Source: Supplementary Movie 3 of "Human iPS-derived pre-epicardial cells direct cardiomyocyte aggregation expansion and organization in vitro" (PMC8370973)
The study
The authors derive pre-epicardial cells (PECs) and cardiomyocytes (CMs) from human induced pluripotent stem cells, culture them together, and test what PECs do to CM arrangement, contraction and calcium handling. CM-only cultures, and CMs with endothelial cells or cardiac fibroblasts, serve as comparisons.

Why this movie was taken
It shows a PEC-CM co-culture at day 7 under electrical pacing (listed as 20 V, 0.6 ms, 0.7 Hz); a separate movie shows CMs alone under the same pacing. Single panel, apparently transmitted light, with no fluorescent marker visible, so the two cell types are not distinguished by colour. No clock, scale bar or label is visible in the frames supplied. The methods describe 10x video at 20 frames per second for 20 s on collagen gels for day 14 strain measurements; whether this day 7 clip was taken that way is not stated.

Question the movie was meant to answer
How do cardiomyocytes cultured with PECs contract under pacing: which parts of the field move, how much, and with what timing relative to one another?

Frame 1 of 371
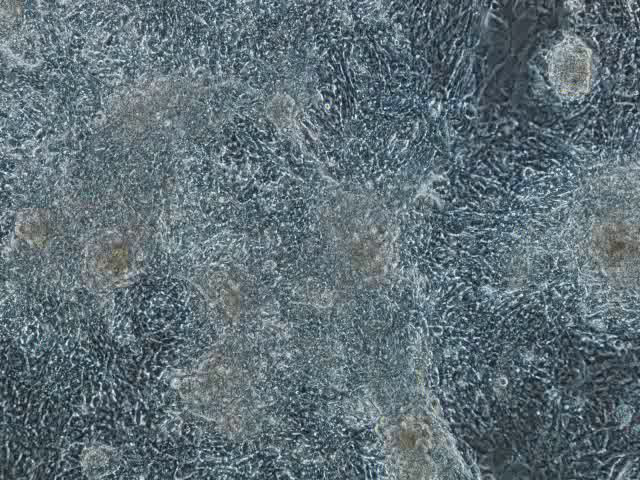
Cardiomyocytes and pre-epicardial cells, both derived from human iPS cells, have formed a nearly confluent tissue after seven days together. In cardiomyocytes generally, a pacing pulse depolarises the membrane, calcium enters through L-type channels and triggers release from the sarcoplasmic reticulum, and the sarcomeres shorten until calcium is cleared; gap junctions carry the excitation from cell to cell. Pre-epicardial cells are not expected to beat, but they could shape contraction by laying down matrix, signalling to the myocytes or changing how they align and couple. Pacing at 0.7 Hz should call for a beat about every 1.4 s, so the test is whether the tissue shortens as one unit or as separate patches.

The cells are packed edge to edge, with elongated cells running in parallel within local swaths whose direction changes across the culture, so any shortening may pull along different axes in different places. Dense mounds, where cells have probably piled up or condensed, interrupt the sheet and could be strong pullers or passive loads. A smoother strip beside one rounded aggregate looks sparsely populated. Phase-type contrast alone cannot tell the two cell types apart, and one still cannot show whether the tissue is relaxed or mid-beat.

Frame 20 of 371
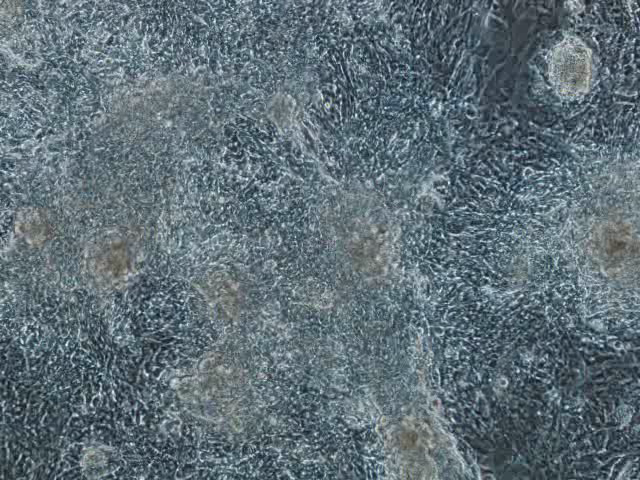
The co-culture is already contracting when the clip opens, and the cardiomyocytes then relax. Cells across most of the field move together toward the dense mounds, reach their limit at about frames 5 to 10 and slide back, half of the way by frame 15 and about seven-eighths by frame 20. Such a return fits calcium being cleared and sarcomeres relengthening, helped by recoil of the stretched cells and matrix.

The shifts are small. Cells between the rounded aggregate and the mound at the field's edge travel farthest, about half a percent of the field's width, toward that mound; the cells along the ridge are drawn toward the central mound. The sparse strip and the rounded aggregate hardly move, so they contain few cardiomyocytes, are held firmly, or are poorly coupled to the rest. Because the mounds sit where the cells converge, they are more likely contractile centres than passive loads, although cell identity is not marked. The frame rate is unconfirmed, so the relaxation cannot yet be given in seconds.

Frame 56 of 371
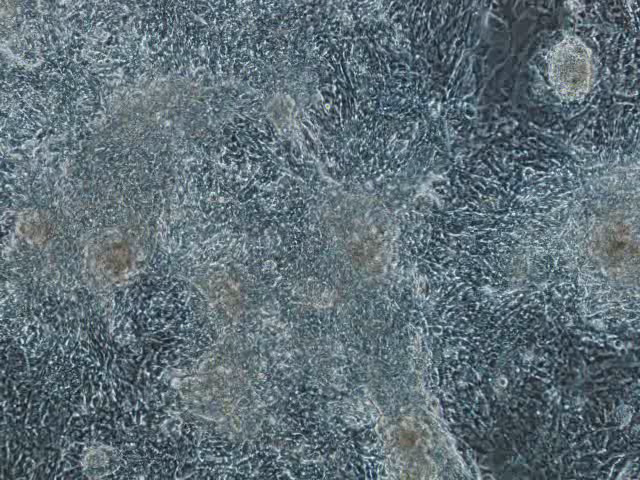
The cardiomyocytes finish relaxing, rest, and then contract again. The last of the inward displacement is lost by about frame 25 and the cells lie still until about frame 50, which fits low cytosolic calcium between action potentials. The second contraction then rises steeply: the tissue has covered half of its inward travel by frame 54 and four-fifths by frame 56.

The same cells go the same way as before, the ridge cells toward the central mound and the elongated cells toward the edge mound, so the pattern of pull is set by where the contractile tissue lies and how it is anchored. The edge mound's neighbours start first, by one or two frames, and the rest of the moving field follows almost at once. That near-simultaneous start would be expected if field pacing excites many cells directly or if gap junctions spread the excitation quickly; motion alone cannot separate these. The sparse strip again stays almost still.

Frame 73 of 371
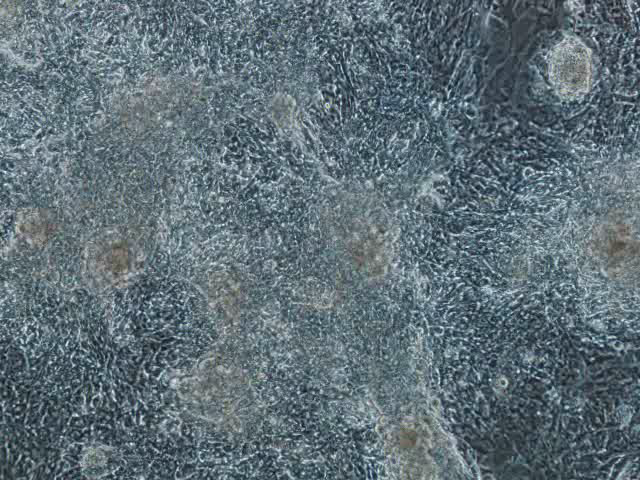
The cardiomyocytes complete their second contraction and relax. The cells reach their inward limit by about frame 59, hold it until about 66, and are halfway back by 69.5, with a fifth of the displacement left at frame 73. The brief plateau suggests that the myofilaments stay active until calcium falls, after which the tissue lengthens more slowly than it shortened: the rise from a tenth to nine-tenths of full travel took about 7 frames, and the fall takes about 10.

The tissue is shortened by more than half for about 16 frames. Regions keep close company: cells around the ridge, the left-hand mounds and the edge mound all hold and release within a few frames of one another, while the strip beside the rounded aggregate barely moves. The mounds and the cells around them therefore beat as one coupled or jointly paced tissue, in which each group is drawn toward its nearest mound and not along a single common axis.

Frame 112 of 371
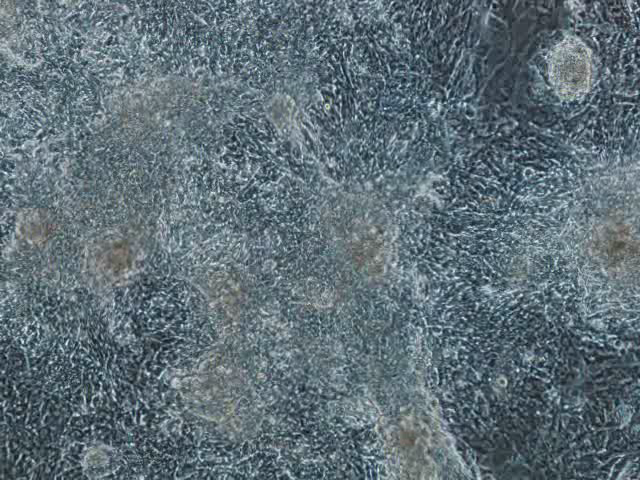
The cardiomyocytes finish relaxing, rest and make their third contraction. The cells are back within a twentieth of full travel by about frame 80 and lie still until 105, then shorten again, reaching half travel at frame 108 and nearly all of it by frame 112. The ridge cells again move toward the central mound and the elongated cells toward the edge mound, whose neighbours are slightly ahead from the first frames of the upstroke.

This contraction starts 54 frames after the previous one. If each contraction answers one pulse at 0.7 Hz, that is 1.43 s, and the clip plays at about 38 frames per second. The 20 frames per second listed for the day 14 recordings would stretch the cycle to 2.7 s, which fits neither every pulse nor every second one. The pacing pulse is not shown, so one-to-one capture is probable but not proved; a spontaneous rhythm could also look regular.

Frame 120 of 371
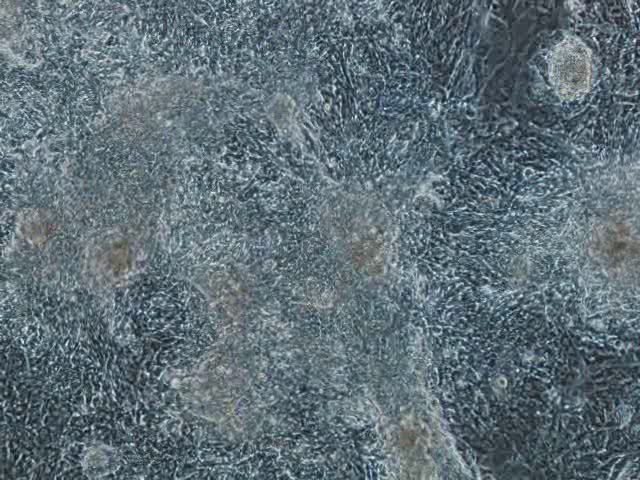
The cardiomyocytes hold their third contraction and begin to relax. The cells stay at full inward displacement until about frame 117, around the edge mound, the ridge and the mounds on the opposite side together, and by frame 120 they have given back about a sixth of it. In the myocytes this is probably the point at which calcium uptake and extrusion overtake release, so that cross-bridges detach and the stretched tissue between the mounds pulls the cells outward again.

If each contraction answers one pulse at 0.7 Hz, these eight frames last about 0.2 s, a short plateau followed by the start of relaxation. The edge mound and the broad arched mound on the far side of the small upper mound, which shorten slightly early, also tend to let go slightly early, by one or two frames. The order of release therefore roughly repeats the order of shortening there, as expected if each region runs through a similar calcium cycle from its own starting time.

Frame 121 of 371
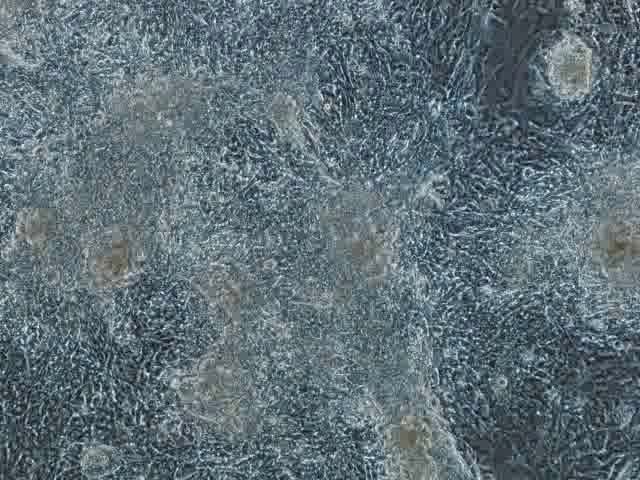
The cardiomyocytes are in rapid relaxation. In this single step the cells fall from about 83 to 61 percent of full inward displacement, sliding away from the mounds as they do after the earlier contractions. The ridge cells move back from the central mound, and the elongated cells move back from the edge mound.

A blocky compression refresh falls on the same frame and changes the texture everywhere, even in the still strip, so texture alone would be misleading; the directed displacement is what identifies relaxation. Some frames in this file repeat the one before, so one visible step can carry the motion of two frames, and its speed should not be read as the speed of sarcomere relengthening. The strip shows the refresh with almost no displacement, which separates the imaging effect from the movement of the cells.

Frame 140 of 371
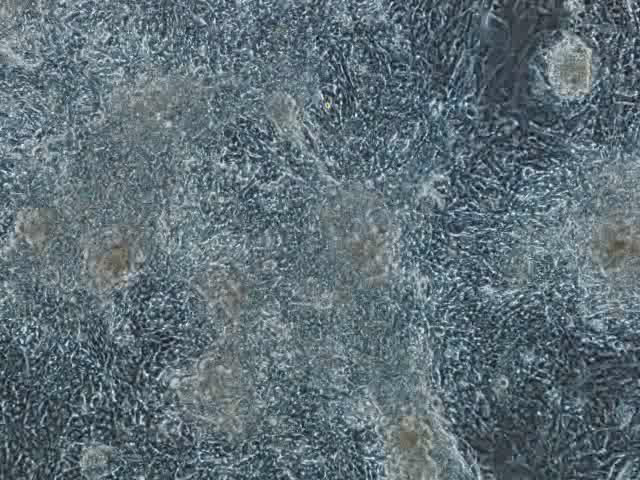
The cardiomyocytes finish relaxing and come to rest. The cells pass half of their return by about frame 123, keep only 15 percent of their inward displacement at frame 127, and are essentially back in their resting places by frame 133, where they remain to frame 140. They return to the positions held before this contraction, so the beat is elastic and reversible, without a lasting shift of the mounds or the ridge.

The main fall, from nine-tenths to one-tenth of full travel, takes about 10 frames, or about 0.25 s if contractions follow 0.7 Hz pulses one for one. It is slower at the end than in the middle. A slow tail could reflect the last calcium being removed by the sarcoplasmic reticulum pump and the sodium-calcium exchanger, or viscous creep of the matrix; movement alone cannot tell which. The ridge cells and those around the central mound return as part of the same event.

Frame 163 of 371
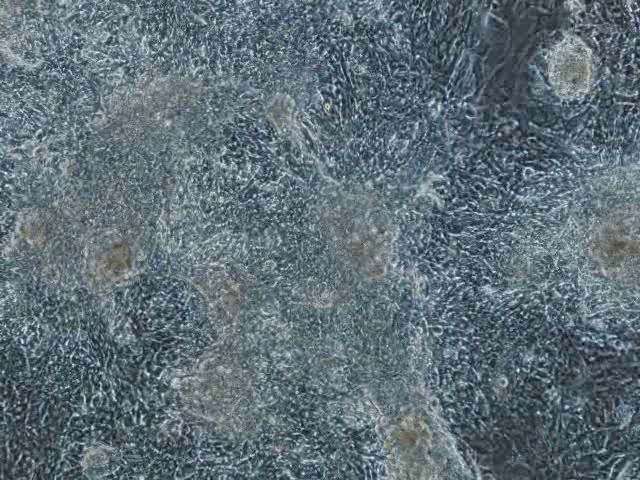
The cardiomyocytes rest and then start their fourth contraction. The cells lie still in their relaxed positions until frame 158, begin to shorten at 159, cover half of their travel by about 161 and three-quarters by 163. The half-rise comes 53 frames after that of the previous contraction, one frame less than the interval before it, so the rhythm is steady to within the frame sampling, as expected if the pacing is capturing the tissue.

The rounded aggregate is a useful contrast. It sits beside a sparse strip and moves less than a tenth as far as the most mobile cells near the edge mound, so it is not an active centre of the beat, whereas the broader mounds draw their neighbours inward. Its cells may be mostly non-contractile or dead, or firmly attached to the substrate; without a marker these remain guesses.

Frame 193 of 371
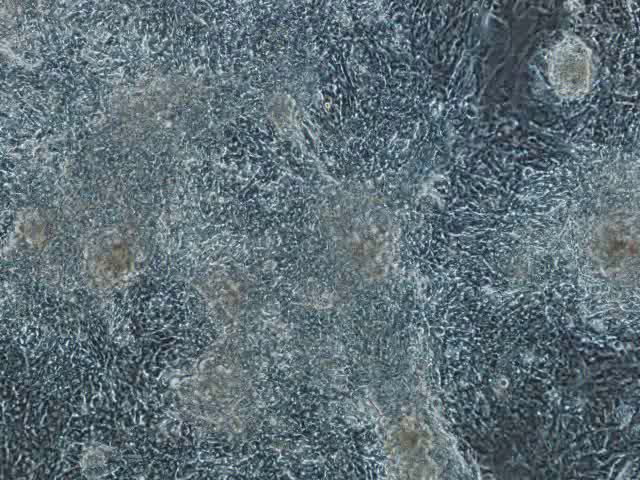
The cardiomyocytes complete their fourth contraction and return to rest. The cells stay at full inward displacement from about frame 166 to 173, are halfway back by 177, retain 7 percent at 187 and are still by 193. The amplitude and the map of movement match the earlier contractions closely, so within these few beats there is no alternation of strong and weak twitches and no failing region.

The tissue does not simply shift sideways. Local area shrinks by a few percent, up to about 6, around the central mound, the edge mound and several others, while the sheet between them is stretched by up to about 5 percent. The mounds therefore act as contractile centres that lengthen their less active or weaker surroundings. Cardiomyocytes in those stretched areas may also be active but lose to stronger neighbours, which displacement cannot show.

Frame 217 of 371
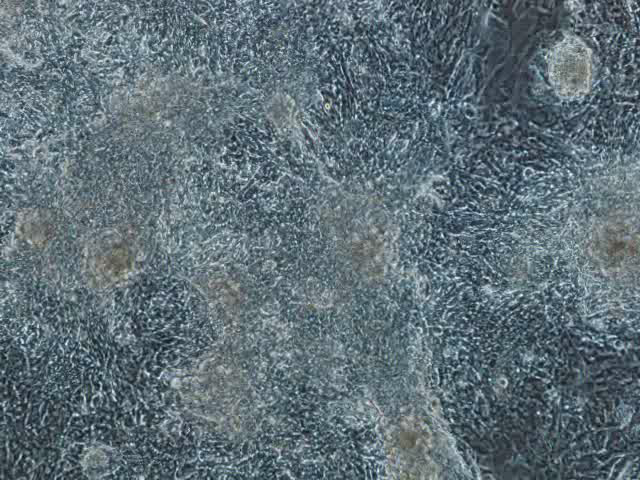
The cardiomyocytes rest until frame 212 and then begin their fifth contraction. Shortening starts at 213, reaches half of full travel at about 215 and nearly three-quarters by frame 217, again with the ridge cells moving toward the central mound and the elongated cells toward the edge mound.

The half-rise follows the previous one by 54 frames, so the rhythm has held between 53 and 54 frames for three intervals. Such regularity fits an external pacemaker, although a stable spontaneous focus could do the same. If each contraction answers a 0.7 Hz pulse, the tissue spends about 0.43 s of each 1.43 s cycle more than half shortened and the rest relaxed or nearly so. That long rest gives the cardiomyocytes time to clear calcium and refill the sarcoplasmic reticulum before the next pulse, which may be why successive contractions are so alike.

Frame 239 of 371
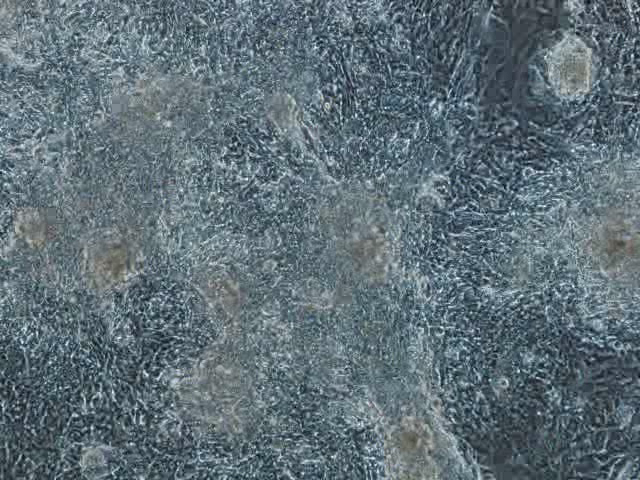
The cardiomyocytes complete their fifth contraction and relax fully. The cells hold full inward displacement from about frame 221 to 226, are halfway back by 231, keep 12 percent at 235 and are at rest by 239. The mounds, the ridge and the elongated cells leading into the edge mound go through this together, with only a few frames between the first region to release and the last.

The abrupt texture change at frame 239 falls when the tissue is already nearly still and brings no inward pull, so it is a compression effect and not a new contraction. The cells again regain their earlier resting positions. That repeated, complete recoil means the pull is brief and sarcomere-like, and not the steady tension or slow remodelling that non-muscle cells such as pre-epicardial cells would produce.

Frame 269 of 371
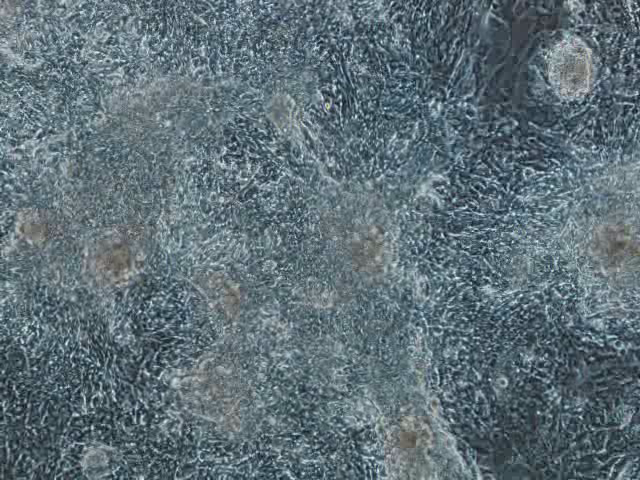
The cardiomyocytes rest and then launch their sixth contraction. The cells remain relaxed through frame 264, start to shorten at 265, pass half of their travel at about 268 and reach two-thirds of it by frame 269. The half-rise comes 53 frames after the previous one, so the beat stays on its steady rhythm.

The edge mound's neighbours run ahead again: by frame 266 they have made about a quarter of their travel when the rest of the moving field has made about a tenth. They have led at each of the upstrokes so far, by roughly one or two frames, or 20 to 50 ms if the contractions follow 0.7 Hz pulses. The edge mound may be nearer a stimulating electrode, be the easier tissue to excite, or develop force faster. Blocky compression hides its core, so this timing comes from the cells around it, and sampling is too coarse to measure conduction.

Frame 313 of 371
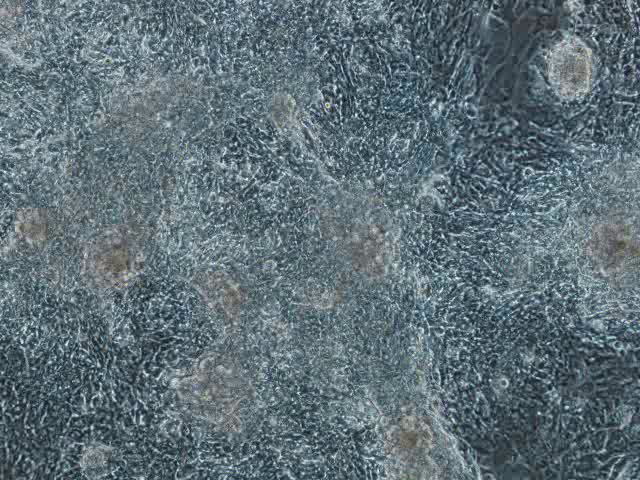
The cardiomyocytes complete their sixth contraction, relax and rest. The cells are fully drawn in from about frame 273 to 279, about a third of the displacement remains at 284 and 7 percent at 291, and they lie still from about frame 300 to 313. The ridge cells and the elongated cells near the edge mound return to the same resting places as before.

The spread between regions is narrow. Among the cells that move most, half-shortening falls within about 3 frames and half-relaxation within about 4, or roughly 5 and 7 percent of a cycle. The field therefore contracts nearly in step but not exactly: the broad arched mound and the edge mound lead, and the cells near the central mound and on the side toward the small upper mound come last. Pre-epicardial cells could help this coordination by coupling or aligning myocytes, but the movie shows only the outcome.

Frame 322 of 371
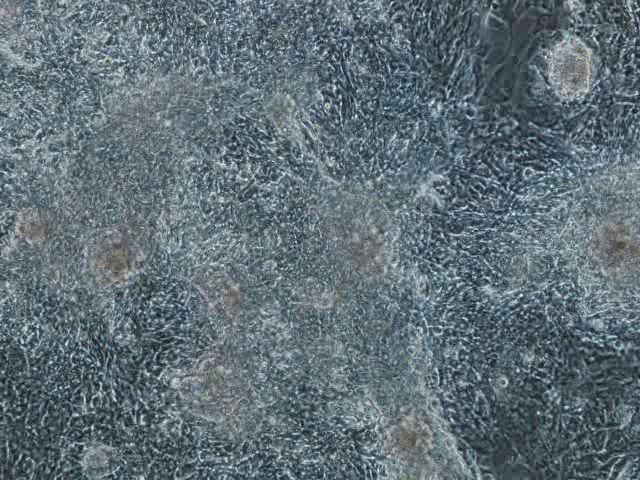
The cardiomyocytes rest and then begin their seventh contraction. The edge mound's neighbours start to move by about frame 318, most of the field follows at 320, and by frame 322 the cells have covered about three-fifths of their full inward travel. The half-rise comes 53 frames after the previous one, so the rhythm is unchanged.

The elongated cells converging on the edge mound are pulled along their own length, toward the mound. Alignment of that kind would direct the force that the mound develops, and repeated pull could in turn maintain the alignment over days. Pre-epicardial cells may have contributed through matrix or guidance, but that is a guess, because nothing here marks them. The sparse strip remains almost still, so the pull does not carry across it to any visible extent.

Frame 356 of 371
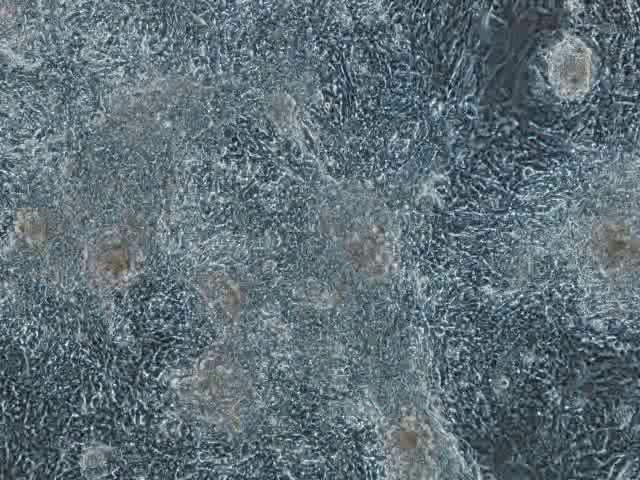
The cardiomyocytes complete their seventh contraction and return to rest. The cells hold full inward displacement from about frame 326 to 332, are halfway back by 337 and are still by 350. Amplitude, direction and duration match the earlier beats, so the tissue shows neither fatigue nor build-up of resting tension: the cells start each contraction from the same place, to within the measurement.

The texture change at frame 356, with blocky edges on the mounds, comes in the middle of rest and brings no directed movement; it is a compression effect and not an extra beat. Six intervals between successive relaxations average 54 frames. If the cardiomyocytes follow 0.7 Hz pulses one for one, each twitch rises in about 0.16 s and falls in about 0.25 s, measured between a tenth and nine-tenths of full travel, which leaves more than half of the cycle for rest.

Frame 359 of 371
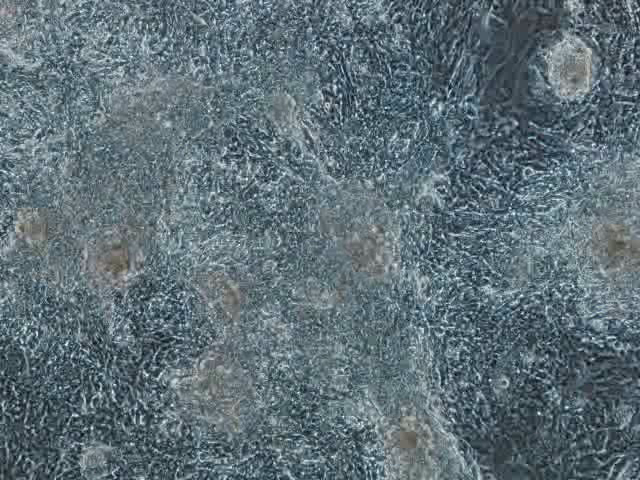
The co-culture stays relaxed. Across these three frames the cells around the central mound, the ridge and the edge mound keep the resting positions they have held since about frame 350, so the cardiomyocytes are between contractions, probably with low cytosolic calcium and relaxed sarcomeres.

Rest is expected here: the previous contraction began at about frame 319 and contractions are about 53 to 54 frames apart, so the next should start at about frame 371 to 373. Stillness in this short interval therefore says nothing against capture. It does show that the inward pull is not sustained between beats, although a steady tension held by non-contractile cells, such as pre-epicardial cells, would not appear as movement.

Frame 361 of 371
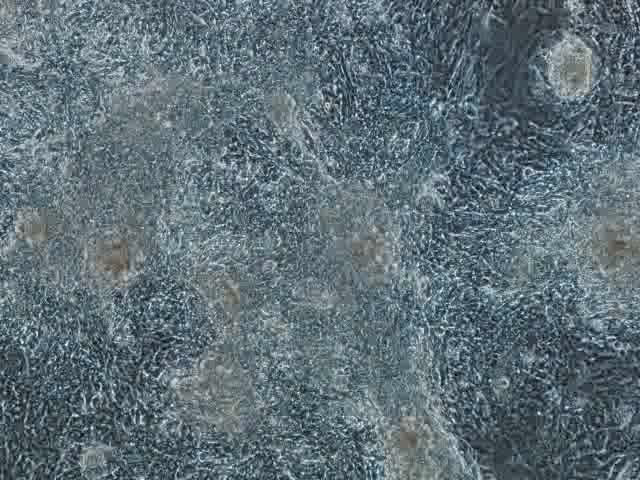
The co-culture remains relaxed between contractions. Its cells do not move in these two frames; at frame 361 the texture alters in one step everywhere, including the strip and the rounded aggregate, without any pull toward the mounds. A similar refresh came 240 frames earlier, at frame 121, but that one fell during relaxation and the cells were moving as well, whereas here they are at rest.

The comparison helps the biology. A refresh changes texture in the contracting tissue and the quiet strip alike, but a contraction displaces the cells around the mounds and leaves the strip nearly still. Redrawn without relying on earlier frames, the tissue also shows the same resting layout as before, so repeated contraction has not caused slow drift or lasting compaction over the beats seen.

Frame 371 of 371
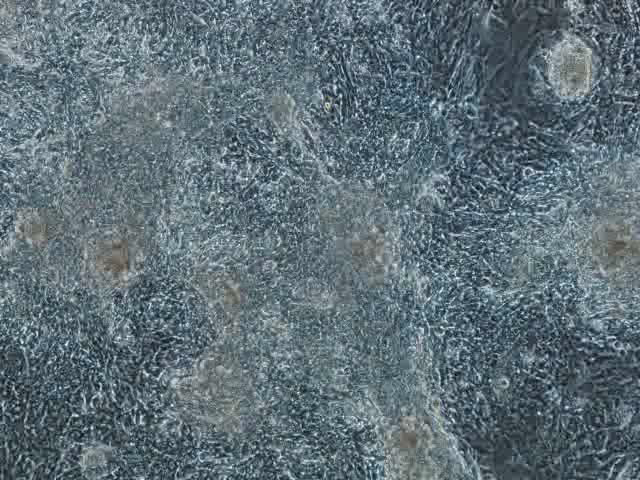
The co-culture rests until about frame 369 and then, in the last two frames, probably starts an eighth contraction at the edge mound. The cells beside that mound move about a tenth of their usual travel toward it, well beyond their small wander at rest, while the rest of the field has barely stirred. This is 52 frames after the same cells began the seventh contraction, close to the usual interval, and they have led the earlier ones, but the clip stops before the spread can be seen.

Over the clip the tissue reached full contraction seven times, from the one in progress at the start, at about 53 to 54 frames per cycle. If each answers one 0.7 Hz pulse, the clip lasts about 10 s. The contractions are small, reversible, alike from beat to beat and nearly in step across the mounds and the ridge. Capture is probable, but the pulses are not shown, and motion does not report calcium or how the pre-epicardial cells contribute.

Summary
The day 7 co-culture beats throughout the clip. Seven contractions reach their peak, the first already under way at frame 1 and the others beginning at about frames 51, 105, 159, 213, 265 and 319; an eighth probably begins beside the edge mound at frame 370. Contractions come every 53 to 54 frames. If each answers one 0.7 Hz pulse, the cycle is 1.43 s, the clip lasts about 10 s, and each twitch rises in about 0.16 s, falls in about 0.25 s and stays more than half complete for 0.43 s. In each beat, calcium-triggered sarcomere shortening is the expected cause; the cells slide toward the dense mounds, pause for about 5 to 8 frames, and return fully. Amplitude and direction repeat almost exactly. The movements are small, so they are easily mistaken for texture changes; the refreshes at frames 121, 239, 356 and 361 add texture changes of their own.

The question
The movie answers most of it for motion. Cells move over most of the field, typically by 0.15 percent of the field's width and by up to about 0.5 percent near the edge mound. They converge on the central mound, the edge mound and several others, where local area shrinks by up to about 6 percent, while the sheet between is stretched by up to about 5 percent. The sparse strip and rounded aggregate hardly move. Timing is nearly synchronous: among the most mobile cells, half-shortening spans about 3 frames (5 percent of a cycle) and half-relaxation about 4. The edge mound and the broad arched mound lead slightly in every upstroke measured. The cardiomyocyte-only movie also contracts regularly, every 42 to 47 frames, but its typical displacement is about a fifth as large if the magnifications match. Its regions are about as well synchronised, so these two clips support larger collective movement in the co-culture more than tighter timing. They are one example of each, with no marker, scale bar or pulse trace, and cannot show how pre-epicardial cells act.

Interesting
First, the mounds are where the tissue converges in each beat, so they are probably contractile condensations and not passive loads. The convergence is seen; which cells make it is not. Troponin and lineage staining after tracking, or local laser cutting beside a mound, would test this.

Second, the edge mound and arched mound start one to two frames ahead of most of the field, perhaps 20 to 50 ms. They may be excited first or may develop force faster. In paced human iPS-derived cardiomyocyte sheets, contraction and relaxation waves travel from the stimulated site (PMC7511828), but here the electrode position is unknown, repeated frames limit timing, and confidence is low. Fast voltage and calcium imaging with the electrodes moved would separate the causes.

Third, the clip spends about 30 percent of its cycle more than half contracted, against about 40 percent in the cardiomyocyte-only clip. Faster relaxation in co-culture would fit improved calcium clearance, but the two clips have different frame sampling and possibly different frame rates, so confidence is low. Matched high-speed recording with calcium dye, from many wells, would test it.

